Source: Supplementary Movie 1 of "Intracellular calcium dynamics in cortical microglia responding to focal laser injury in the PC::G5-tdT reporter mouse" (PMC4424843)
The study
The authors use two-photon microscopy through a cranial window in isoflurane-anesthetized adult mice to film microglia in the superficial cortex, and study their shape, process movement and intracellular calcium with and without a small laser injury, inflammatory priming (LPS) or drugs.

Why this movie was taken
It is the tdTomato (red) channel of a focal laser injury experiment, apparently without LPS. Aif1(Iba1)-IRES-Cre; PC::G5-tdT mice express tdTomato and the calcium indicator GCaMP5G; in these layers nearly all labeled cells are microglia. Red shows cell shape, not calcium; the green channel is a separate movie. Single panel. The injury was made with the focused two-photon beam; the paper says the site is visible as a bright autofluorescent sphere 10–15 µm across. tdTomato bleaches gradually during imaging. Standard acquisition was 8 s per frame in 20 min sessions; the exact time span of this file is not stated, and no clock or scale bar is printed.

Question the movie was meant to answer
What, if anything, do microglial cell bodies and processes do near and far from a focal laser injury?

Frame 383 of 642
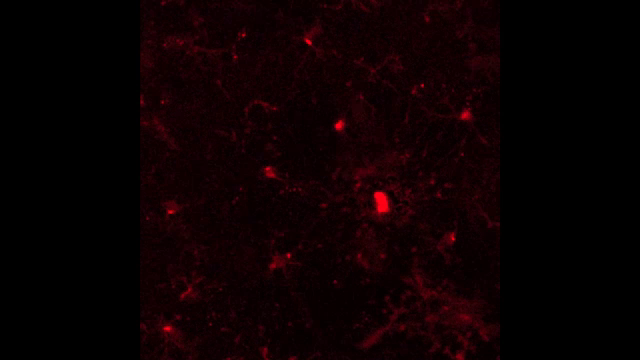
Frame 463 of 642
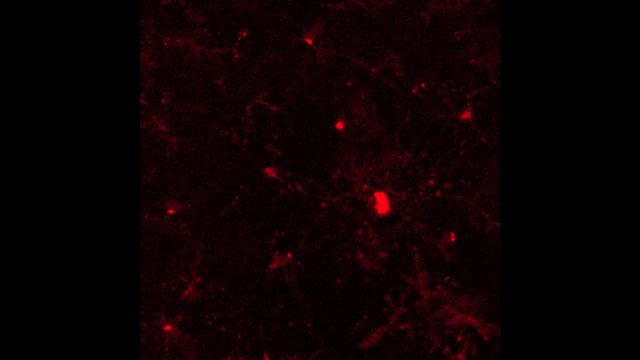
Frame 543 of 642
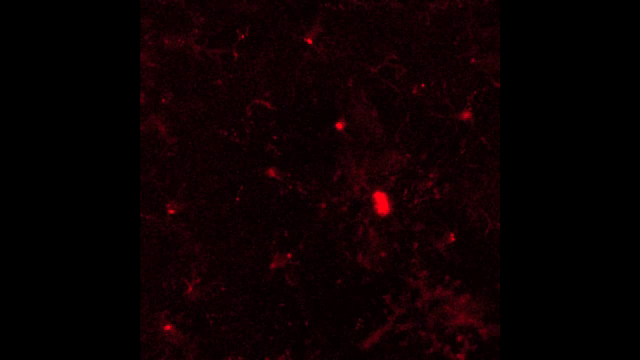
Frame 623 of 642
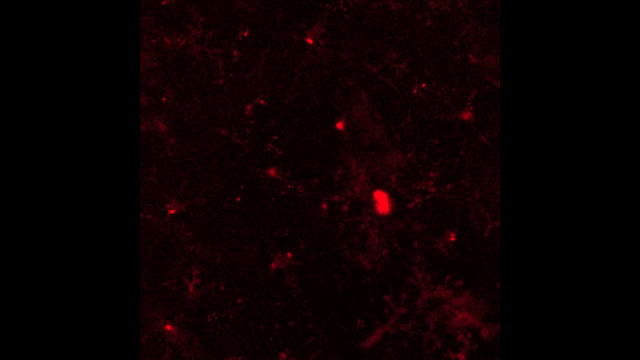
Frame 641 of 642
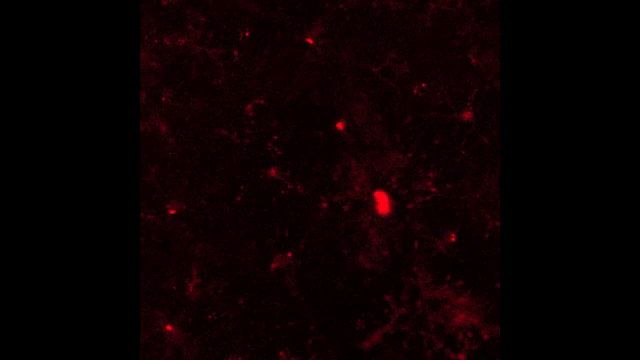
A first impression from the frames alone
The lesion outline grows late and unevenly, gaining lobes. Frames: the bright body is nearly constant for the first half, then broadens after tips arrive, visibly along its lower and right edges by about 403. By 549-641 it is more rounded with a scalloped left edge. A growth onset after contact, with lobes, is hard to explain by constant glare. Inference: processes wrap the surface or deposit material, or damaged material swells and its autofluorescence increases. Saturation can turn small brightening into apparent growth.

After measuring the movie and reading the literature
Microglial tips may thicken a laser scar's outline
In this one experiment the bright laser scar looks about a third larger late on, mostly because of added light with the colour of the arriving microglial processes, though in a second experiment most of the added light had the colour of the scar itself.

After a small laser burn in cortex, microglia send processes to the burn, seen as a saturated autofluorescent body. The first reader saw this body grow late, unevenly and with lobes.

The growth is real in this movie. The outline is flat for about 370 file frames and then gains about 34% in area, at every threshold tried. Growth begins after the microglial front arrives: in 7 of 7 growing sectors the edge moves after local arrival. But 5 of 12 sectors met the front without growing, and arrival order does not predict growth order (rho 0.43, p=0.34). Growth is mainly left and below. Part of the left-side advance recovers a small sideways shift, the right-edge change came before contact, and no lobes form: the outline becomes smoother. Haze over a saturated body explains about a third of the edge shift.

What is the added light? Movie 2 shows the same experiment in two colours. The red outline grows 37-40%, the green about 13%. Separating the rim gain into scar colour and process colour gives essentially all process colour: 60.0 against -1.5 of 58.5 red units. This supports processes packed against the scar, unresolved from it, as the main cause in this experiment (0.65). That the light is intact tips, and that contact causes the growth, is inference; no depleted or P2Y12-blocked lesion is available.

The other experiments limit the claim. Movie 3 repeats the speed-up as the ring closes, and process colour dominates only then (19.7 of 31.6 red units). Over the whole movie scar colour supplies 57.8 of 84, some of it while the ring is still away. Movie 5 rises in both colours from the start. Movie 6, where the ring has not reached the scar, has no step, but its red rim rises slightly and the image later dims. So contact-timed growth appears in 2 of 5 experiments counting this one, and process colour dominates the whole gain in 1. Slow swelling or brightening of the scar in some experiments is not excluded; calcium signal or contact outside the plane could imitate it.

The source paper does not mention scar growth, although Supplementary Figure 2B prints a larger, rounder scar at 20 min. Its legends describe processes invading the site and, in Movie 7, a spherical containment. Ring-like closure and shielding of laser damage are known (PMC6513965; PMC7290360). What remains is a caution: after contact, the red outline in this recording is not a clean measure of injury size.

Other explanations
1. Scar swelling or rising autofluorescence. Main cause in Movie 1/2: 0.17; a contributor in some experiments: ~0.5. For: Movie 3 (57.8 of 84 red units have scar colour) and Movie 5 (both colours rise together from the start; 16.8 of 18.4 in frames 41-201); small scar-coloured part late in Movie 2 (3.3 of 14.0 and 2.7 of 7.0). Against in Movie 2: total scar-coloured gain about zero; Movie 1 flat before contact. Green calcium signal in contacting tips could mimic scar colour in Movie 3 (green processes visible late).
2. Saturation with additive haze: 0.08. For: saturated core, most haze in growing sectors. Against: explains a third of the shift.
3. Focus or field drift: 0.07. For: ~1 px body shift against the field. Against: would change both colours alike; other spots do not broaden.
4. Material deposited or engulfed at the rim: 0.03; not separable from packed tips.

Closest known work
PMC4424843 (source, passages opened): same containment of the site by processes; does not measure the scar.
PMC6513965 (nearest other paper, passages opened): ring-like front of processes around a ~20 um bright autofluorescent sphere after two-photon damage; injury size is defined immediately after ablation; passages seen do not follow it over time.
PMC7290360 (review, passages opened): reports from Davalos 2005 and Nimmerjahn 2005 that processes approach a laser ablation and shield the injured site; the originals were not opened.
PMC4634193 (passages opened): processes go to laser lesions in slices; passages seen say nothing of scar growth.
PMC5783715 (abstract only): processes envelop sites of tissue damage.
Left as new: only a measurement, in one experiment, that the red outline grows after arrival with process-coloured light.

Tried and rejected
Constant glare (flat for ~370 frames). General gain or focus change (other spots do not widen). Additive haze alone (a third of the shift). Lobes (solidity rises). Lower-right growth (none). Sector-by-sector timing order (not significant). Process colour as the main source in Movie 3 (unmixing came out against it). Movies 4-6 are weak controls: different LPS treatment; Movies 5 and 6 dim at the end. Unmixing assumes two fixed colours; compressed video, and red bleaching and calcium signals change the process colour. Seven literature searches match titles and abstracts only.

